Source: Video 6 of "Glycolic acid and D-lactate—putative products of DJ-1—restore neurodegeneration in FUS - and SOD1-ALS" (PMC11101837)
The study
The authors grow human iPSC-derived spinal motor neurons from ALS patients and healthy donors, film organelles in their axons, and test how compounds and inhibitors that act on metabolism affect them.

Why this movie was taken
It tests the role of mitochondrial function in healthy control (Ctrl) neurons, matured 21 days in microfluidic chambers where axons grow through 900 µm microchannels away from the cell bodies. Rows: Mock; Oligo A (oligomycin A, blocks respiratory chain complex V); CCCP (an uncoupler). The inhibitors (10 µM) were added only to the distal site, 4 h before imaging according to the legend and methods (the results text says 24 h). Left column: distal channel end; right: proximal end, nearer the cell bodies. Each panel shows one microchannel holding a bundle of typically 5–20 axons. Lysotracker Red marks lysosomes, displayed in a blue-to-white colour scale (cyan hot). About 3.3 frames per second for 2 min; clock in seconds; scale bar 10 µm.

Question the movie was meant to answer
Does inhibiting mitochondria at the distal site affect lysosome movement in axons, and is any effect the same at the distal and proximal ends?

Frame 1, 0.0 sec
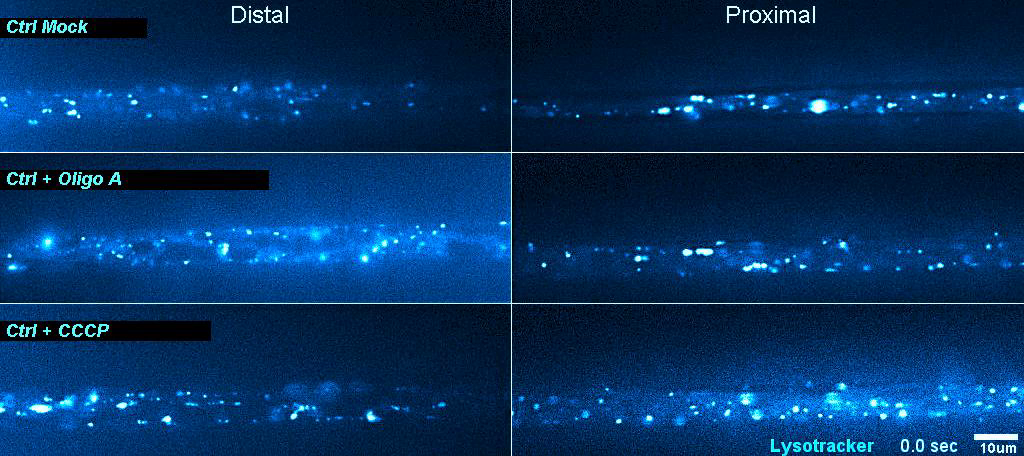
Motor axons depend on lysosomes that travel long distances along microtubules, and this movie asks how far that traffic relies on local mitochondria. From other work, kinesins carry lysosomes outward and dynein carries maturing degradative ones back toward the cell body. Both motors burn ATP, as does the V-ATPase that acidifies the lumen and so traps Lysotracker. Oligomycin blocks mitochondrial ATP synthesis, whereas CCCP collapses the proton gradient and can make ATP synthase run backwards, consuming ATP. Because only the distal site is dosed, the proximal axons test whether damage stays local or spreads.

The axons in all six channels still hold discrete Lysotracker-positive organelles, so hours of distal inhibition have not abolished lysosomal acidity, even with CCCP, which can also leak protons across lysosomal membranes. Small puncta lie scattered along the bundles, with brighter clusters or larger bodies in several, including proximal Mock, so clustering alone does not mark inhibition. Proximal CCCP axons contain many rounded puncta amid diffuse signal, and distal Oligo A is also hazy; this could be cytosolic or out-of-focus dye, and brightness may not be comparable between panels. Each bundle mixes several axons, and a single frame cannot separate moving from stalled lysosomes; the next frames must show that.

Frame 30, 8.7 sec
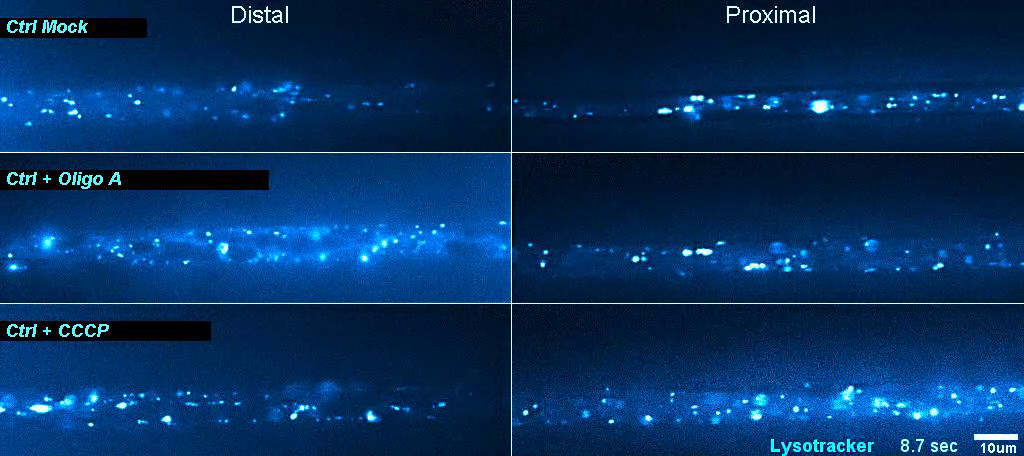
Proximal axons of both inhibitor-treated bundles are still carrying lysosomes. In Oligo A and in CCCP, small lysosomes run up to about 15 µm toward the proximal side at roughly 2 µm/s, while others wait before a shorter run or stay parked. In earlier work with this chamber layout, that direction points to the cell body (PMC6233479), so these runs are retrograde. Their speed, with pauses before some runs, fits motor-driven transport, probably by dynein, rather than diffusion. So these segments still have enough ATP, perhaps from local undosed mitochondria or glycolysis.

Distally, untreated axons are already busy: about a dozen Mock lysosomes travel 3–9 µm outward, and one runs about 16 µm toward the cell-body side at 2.7 µm/s. No CCCP lysosome makes such a run; in Oligo A one punctum jumps back and forth and another creeps. The contrast fits arrest at the dosed end, although nine seconds is short. In proximal Mock, the large body and brightest cluster stay put as smaller puncta shift, so some lysosomes are normally parked.

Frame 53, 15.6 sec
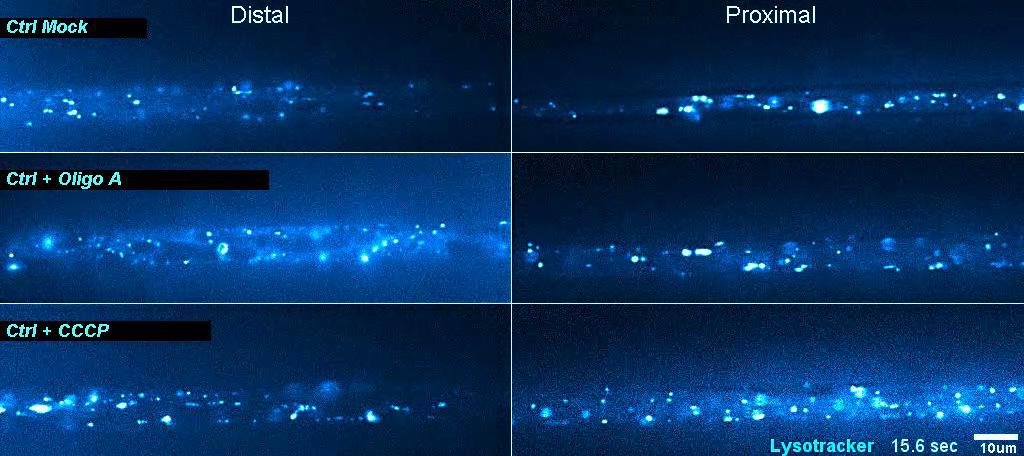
The proximal Oligo A axons keep hauling lysosomes toward the cell-body side, including large, faint, rounded bodies about 3 µm across. One makes a 3 µm step in about 2 s, then rests. Smaller lysosomes in neighbouring tracks run up to 9 µm. A bright cluster beside them holds still, so this is cargo transport, not sliding of the whole bundle. The faint bodies are perhaps autolysosomes, less acidic organelles, or lysosomes blurred by defocus. In proximal CCCP, a large cluster creeps 2–3 µm the same way and rounds up, probably organelles moving or tethered together, while small lysosomes elsewhere in the bundle run about 13 µm at 2 µm/s.

Distally, the contrast is clear: about ten Mock lysosomes travel outward, the longest about 11 µm at 1.5 µm/s, and the brightest mover runs 15 µm toward the cell-body side at nearly 3 µm/s, so both motor directions work there. Nearly all lysosomes in Oligo A and CCCP stay put. That fits a local ATP shortage stalling the motors, but tethering or damaged microtubules could also do it.

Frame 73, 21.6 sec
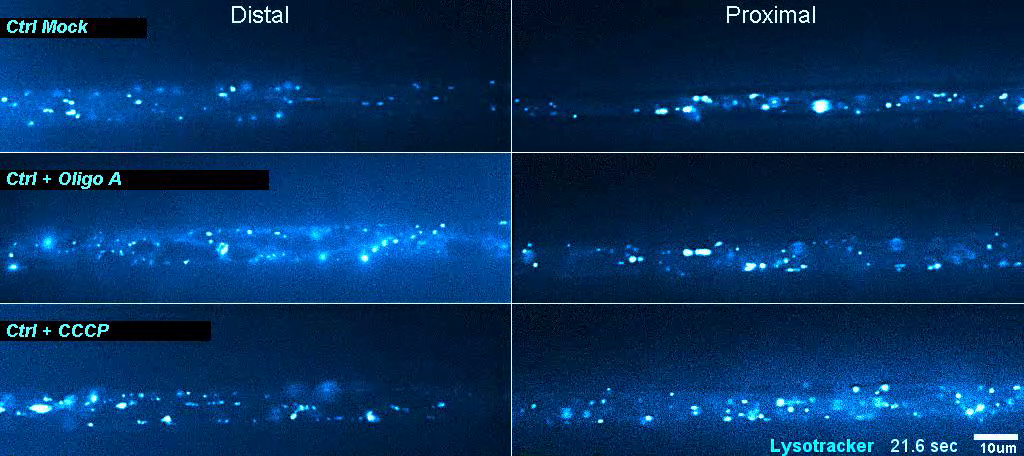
Proximal axons in the CCCP channel are still moving lysosomes selectively. The cluster seen earlier resolves into two bodies: one stays nearly still while its partner travels about 5 µm toward the cell-body side in 6 s. This weakens my earlier tethering guess, since any link was at most temporary; they may even lie in separate axons. A small lysosome covers about 18 µm at 3 µm/s in the same bundle, so dynein probably still has enough ATP for long runs.

Proximal Oligo A axons carry small lysosomes 5–9 µm, while the large faint bodies creep under 2 µm, perhaps held back by drag in a narrow axon or by fewer engaged motors.

Distally, Mock lysosomes keep running, about a dozen outward by up to 12 µm at 2 µm/s, while the bright one bound for the cell body adds another 15 µm. In Oligo A a single small lysosome has begun to creep outward, 3–4 µm in 6 s; the rest, and all those in CCCP, hold position. Retained Lysotracker signal suggests that motility may fail before acidity, and argues against simple lysosome loss. A local energy deficit fits, though ATP is not measured here.

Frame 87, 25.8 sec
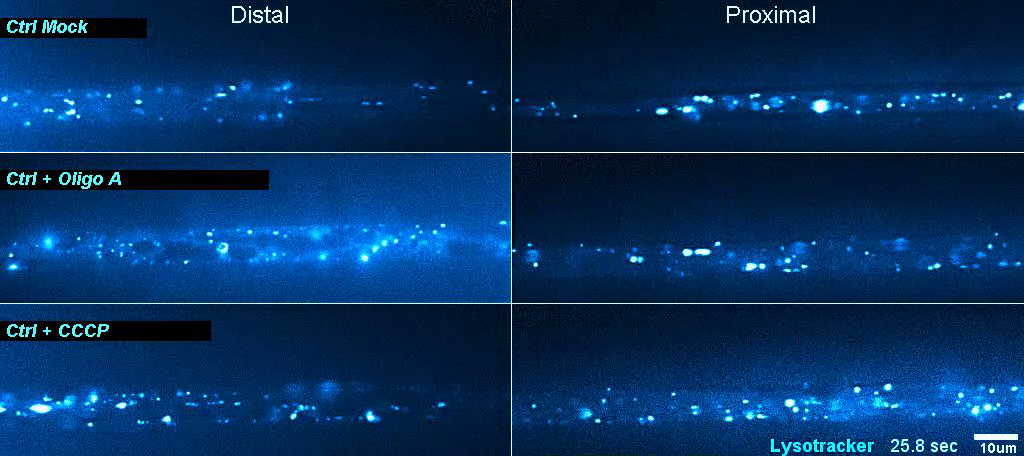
Proximal axons in both inhibitor-treated channels keep running lysosomes toward the cell-body side, so the distal dose still shows no sign of stopping transport here. In Oligo A, one small lysosome covers about 6 µm in 4 s and slips past a large, faint body that hardly moves. The two are either in neighbouring axons or on different tracks in one axon, and a blocked path is not what holds the faint body back.

In proximal CCCP, a bright rounded lysosome advances about 2 µm in the first 1.5 s and then parks, while small ones travel up to 9 µm. This stop-and-go could reflect dynein detaching, opposing kinesins or a local anchor. Proximal Mock lysosomes mostly stay parked, so parking alone does not indicate energy failure.

Distal Mock axons carry traffic both ways through the sparse stretch: two lysosomes run 7 and 11 µm toward the cell-body side at up to 2.7 µm/s, while about ten move outward by up to 8 µm. Apart from the slow outward creeper in Oligo A, lysosomes in distal Oligo A and CCCP remain in place. The failure still looks confined to the treated end.

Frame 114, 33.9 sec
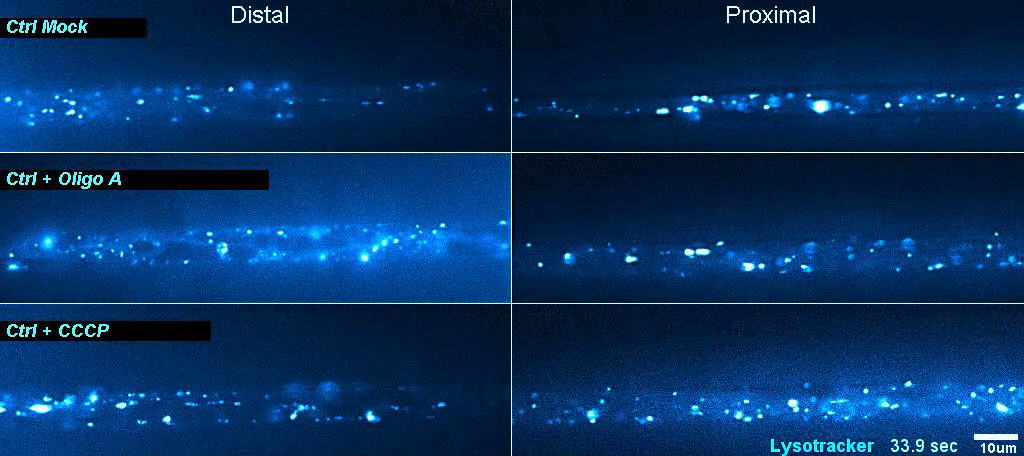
Proximal axons in the Oligo A channel are making their longest runs so far. Two small lysosomes cover about 15 and 20 µm toward the cell-body side at 2–2.5 µm/s. A rounded, hazy body also creeps, travels about 7 µm in 4 s, then parks. Bulk alone therefore does not stop such organelles, which weakens my drag explanation; motor engagement or anchoring probably matters more. In proximal CCCP, small lysosomes run up to 15 µm at 2 µm/s past rounded ones that advance only 3–5 µm. Proximal Mock, though mostly parked, sends one small lysosome about 16 µm the same way.

Distal Mock axons move some 20 lysosomes by 3 µm or more, mostly outward, the longest about 12 µm. A cluster of several lysosomes leaves its parking place and sets off outward together. Kinesin-driven transport is therefore probably strong there. In distal Oligo A, the lone moving lysosome covers about 9 µm outward at 1 µm/s, showing that at least one axon keeps a usable track and some ATP. Other lysosomes in distal Oligo A and all in CCCP stay put, so failure affects both directions. That favours a shared limit, such as ATP or microtubule tracks, over a dynein-only defect.

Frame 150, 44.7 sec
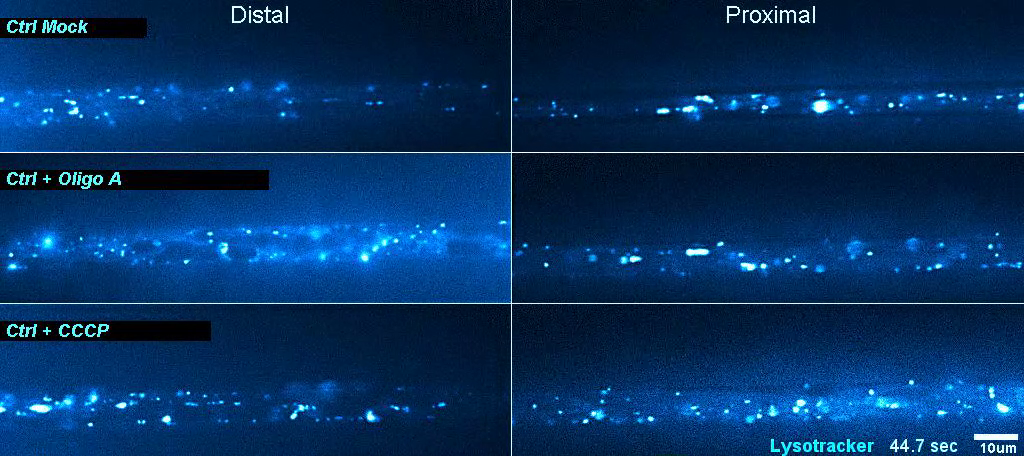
Proximal axons in the Oligo A channel now clearly run transport in both directions. One bright lysosome heads away from the cell-body side, covering roughly 30 µm in 11 s. At 3 µm/s this is far too fast and directed for diffusion and fits a kinesin. A large, hazy body travels about 10 µm the opposite way at a steady 1 µm/s while a similar one barely moves, again pointing to motor engagement rather than bulk. Another bulky lysosome advances about 13 µm toward the cell-body side and stops beside a parked one; contact or fusion cannot be told from overlap.

Proximal CCCP axons are at least as busy: several lysosomes run 15–25 µm toward the cell-body side at about 2 µm/s, close behind one another, while larger bodies stay parked. In distal Mock, the departed cluster travels outward as a loose convoy of four or five lysosomes, 15–23 µm at 1.5–2 µm/s, probably kinesin-driven. Shared timing suggests one axon or a common trigger. Proximal Mock bodies stay mostly still, so basal motility varies. In distal Oligo A only the lone runner moves, another 11 µm outward; the rest, and all in CCCP, remain fixed, strengthening the case for local arrest.

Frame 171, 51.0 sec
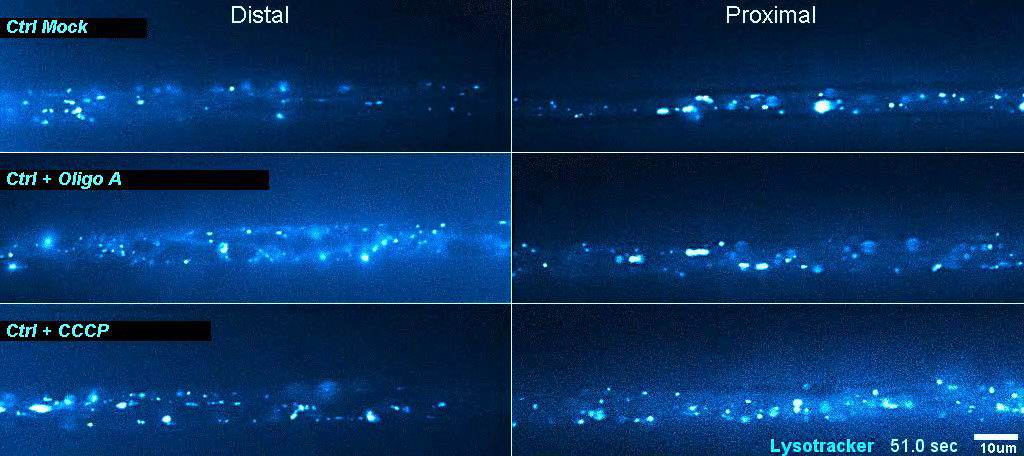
Proximal Oligo A axons sustain the fast run seen earlier: a bright lysosome travels another 16 µm or so away from the cell-body side at about 3 µm/s, then slows among parked puncta. Its steady progress supports single-organelle tracking and kinesin-driven outward transport. It passes a large, hazy body that creeps 3–4 µm the other way and then parks, so neighbouring axons or parallel tracks serve opposing traffic.

In proximal CCCP, a lysosome waits about 2 s, then runs 6 µm toward the cell-body side at roughly 1.4 µm/s, so parking can be reversible. Smaller ones run 15–17 µm at 2.5 µm/s.

Distal Mock axons keep the convoy moving outward, another 8 µm or so at 1.3 µm/s, into a crowded stretch of parked lysosomes; other lysosomes run outward behind it. In distal Oligo A the one runner reaches the outward edge of the view after some 35 µm at about 1 µm/s. Nearly all the others, and those in CCCP, remain fixed. Unlike the proximal CCCP organelle, these have not resumed after nearly a minute, which suggests sustained arrest rather than ordinary pausing, though at least one distal Oligo A axon escapes it.

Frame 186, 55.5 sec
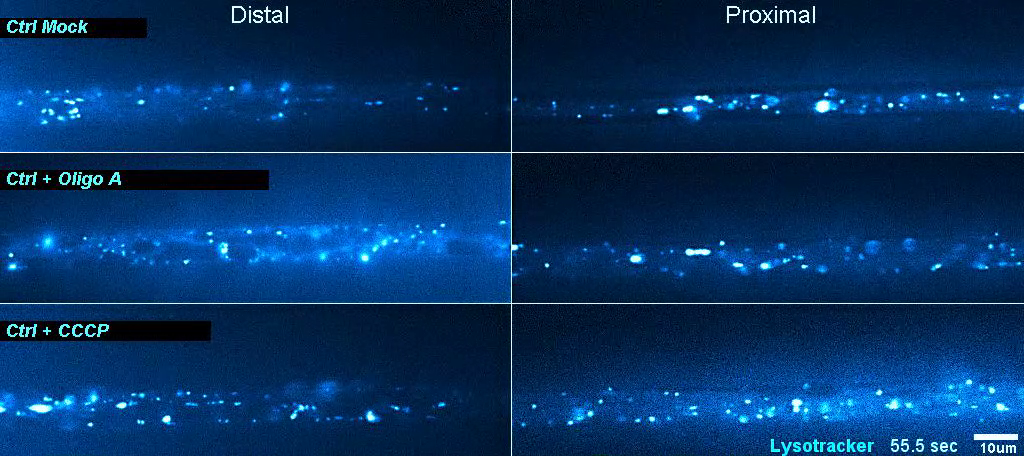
Proximal CCCP axons are still driving long lysosome runs past parked neighbours. One bright lysosome travels about 7 µm toward the cell-body side at a steady 1.5 µm/s, overtaking another that shifts by less than 1 µm, and a smaller one covers 14 µm at 3 µm/s. Movers and parked lysosomes sit in the same short stretch of the bundle, so what differs is probably motor recruitment or anchoring on each organelle, or the state of individual axons, rather than one energy level shared by the bundle.

Proximal Oligo A axons are quieter after their fast runs: the large, hazy bodies shift by about 1 µm or less and most bright puncta stay parked, although a few small lysosomes still run 7–9 µm at 2 µm/s. Since the same bundle was hauling cargo moments ago, this looks like a lull rather than inhibition reaching the proximal end.

Distal Mock axons run several lysosomes outward, up to 9–10 µm at 2 µm/s, adding support for kinesin-driven transport there. The prominent lysosomes in distal Oligo A and CCCP still hold their places.

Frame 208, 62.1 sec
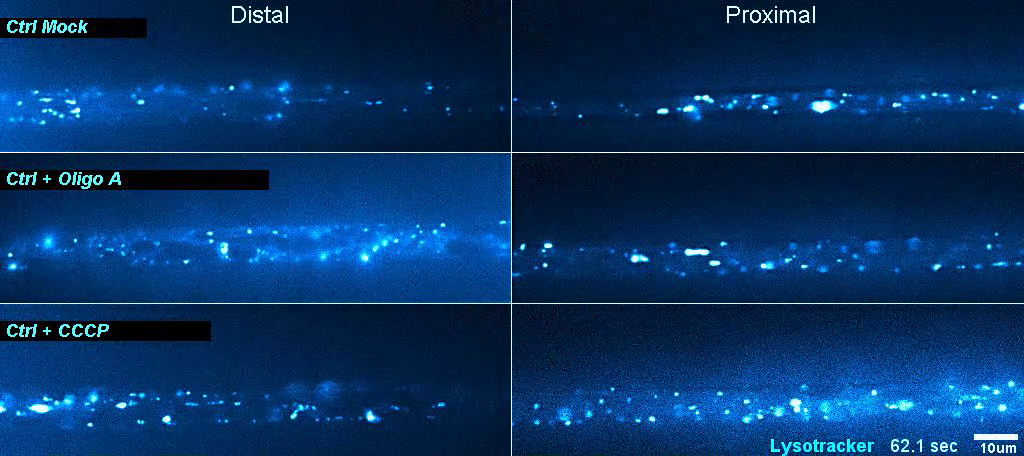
Proximal axons in both inhibitor-treated channels keep running lysosomes past parked neighbours, so the lull I noted in Oligo A was brief. In proximal CCCP, one small lysosome catches up with another, overlaps it for about a second, then leaves it behind, covering roughly 11 µm toward the cell-body side at nearly 2 µm/s. The one overtaken hardly shifts, so overlap here is passing, not fusion, as expected for separate tracks or neighbouring axons.

Proximal Oligo A axons run both directions: lysosomes advance 7–15 µm toward the cell-body side at 1–2.3 µm/s, while two others drift steadily 5–6 µm outward at 0.8–0.9 µm/s, one of them coming to rest beside the fixed rod-shaped cluster. The outward movers are far slower than the earlier 3 µm/s runner, perhaps because opposing motors or anchors restrain them.

Distal Mock axons send three lysosomes 16–18 µm outward at 2.5–2.8 µm/s, among shorter runs. Distal Oligo A and CCCP lysosomes make none, so the contrast at the dosed end is at its plainest.

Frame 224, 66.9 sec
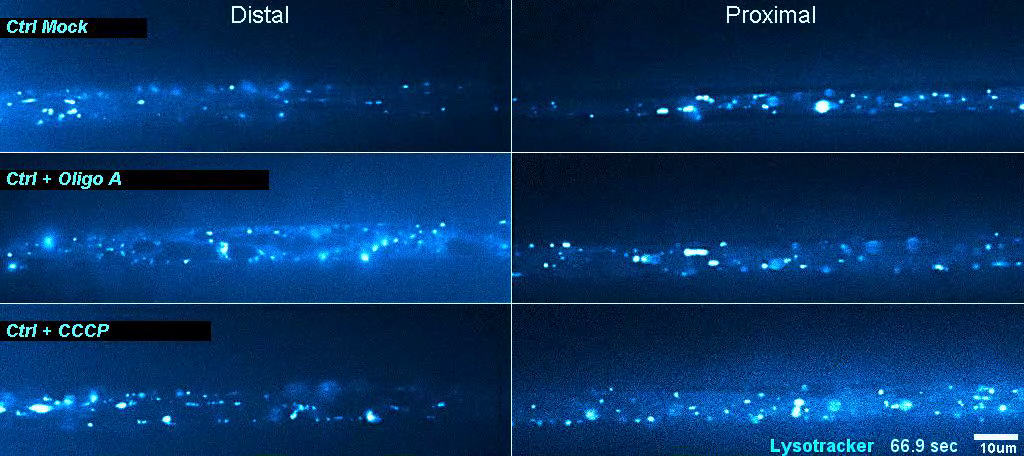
Proximal axons in the inhibitor-treated channels are still moving lysosomes both ways. In Oligo A, a small lysosome starts outward and covers about 13 µm in 4 s at over 3 µm/s, the second fast outward runner in this bundle, again fitting kinesin. Another drifts steadily about 4 µm outward at 0.8 µm/s, continuing a slow outward movement from the last interval, until its signal meets a brighter lysosome that stays parked. It could be docking or simply entering overlap. Other lysosomes advance 4–7 µm toward the cell-body side while the large, hazy bodies stay put. In proximal CCCP, one small lysosome runs 9 µm that way at nearly 2 µm/s, a rounded cluster travels about 5 µm, and another lysosome waits about 2 s before creeping 1–2 µm.

Distal Mock axons run more than a dozen lysosomes outward, the fastest about 15 µm at 3 µm/s. Lysosomes in distal CCCP stay in place and Oligo A shows only an occasional faint moving punctum, so the arrest there persists past a minute.

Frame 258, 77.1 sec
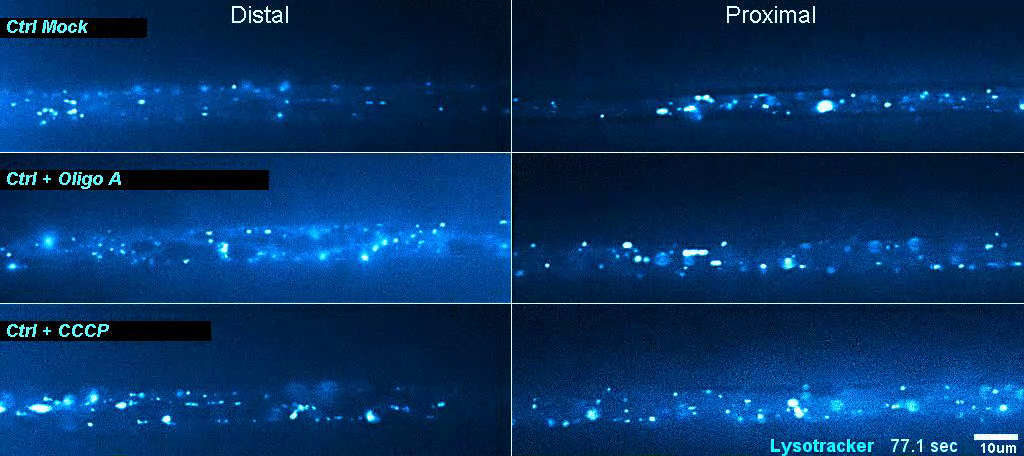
Proximal axons in the Oligo A channel let two lysosomes meet and part. One catches its neighbour, and they advance together as an elongated pair for about 4 µm toward the cell-body side. After about 5 s one stalls while the other runs 9 µm further at nearly 2 µm/s. Cotransport is possible, but any link was brief; the split shows they did not fuse, and probably only one kept its motors engaged.

A hazy body travels about 6 µm and slows beside the fixed rod-shaped cluster, and another, long parked, moves about 3 µm in the last 3 s, so even bulky organelles stall reversibly. Where the outward drifter met its bright neighbour, a bright lysosome leaves slowly the other way; whether this is the drifter reversing is unclear. In a separate track, a lysosome runs about 14 µm outward at 1.5 µm/s.

Proximal CCCP lysosomes run up to 18 µm toward the cell-body side at about 2 µm/s. Distal Mock axons send about twenty lysosomes outward, the longest about 20 µm. Distal Oligo A and CCCP lysosomes hold their pattern for another 10 s.

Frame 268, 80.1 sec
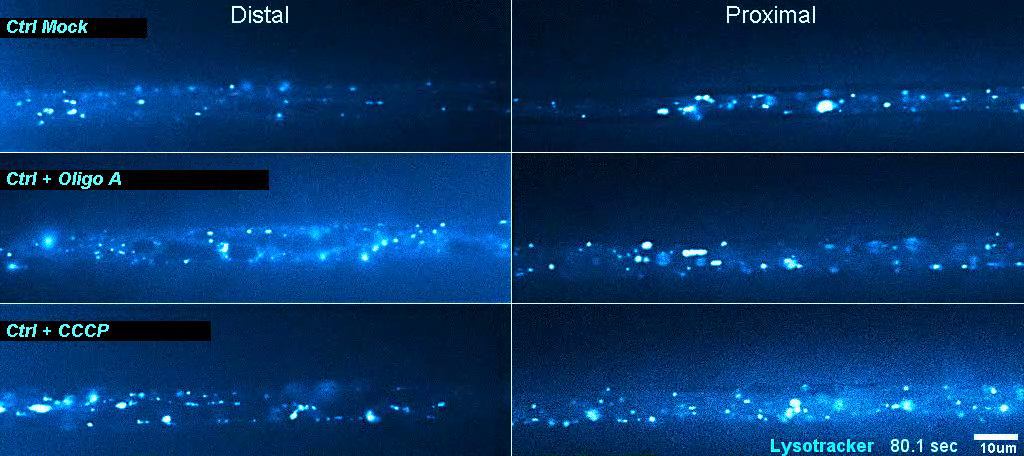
Proximal axons of the Oligo A channel are still powering bulky cargo: a hazy body travels about 5–6 µm toward the cell-body side at a steady 1.8 µm/s, while two larger hazy bodies ahead of it stay parked. A bright lysosome nearby covers about 2 µm in the first 0.6 s, then slows as it comes alongside a parked pair. Crowding could slow it, but so could loss of engaged dyneins or pull from kinesins. A lysosome parked since the start begins to creep about 1 µm outward toward a bright cluster, so even a long stop can end.

Proximal Mock axons send one small punctum about 4 µm outward before it pauses, and another about 4 µm toward the cell body, so untreated proximal axons carry traffic both ways around their parked bodies. In proximal CCCP, two bright bodies merely shift against each other, but small lysosomes run up to 6 µm at 2 µm/s.

Even in 3 s, distal Mock axons move about six lysosomes 3–6 µm outward at up to 2.7 µm/s; none does so in distal Oligo A or CCCP.

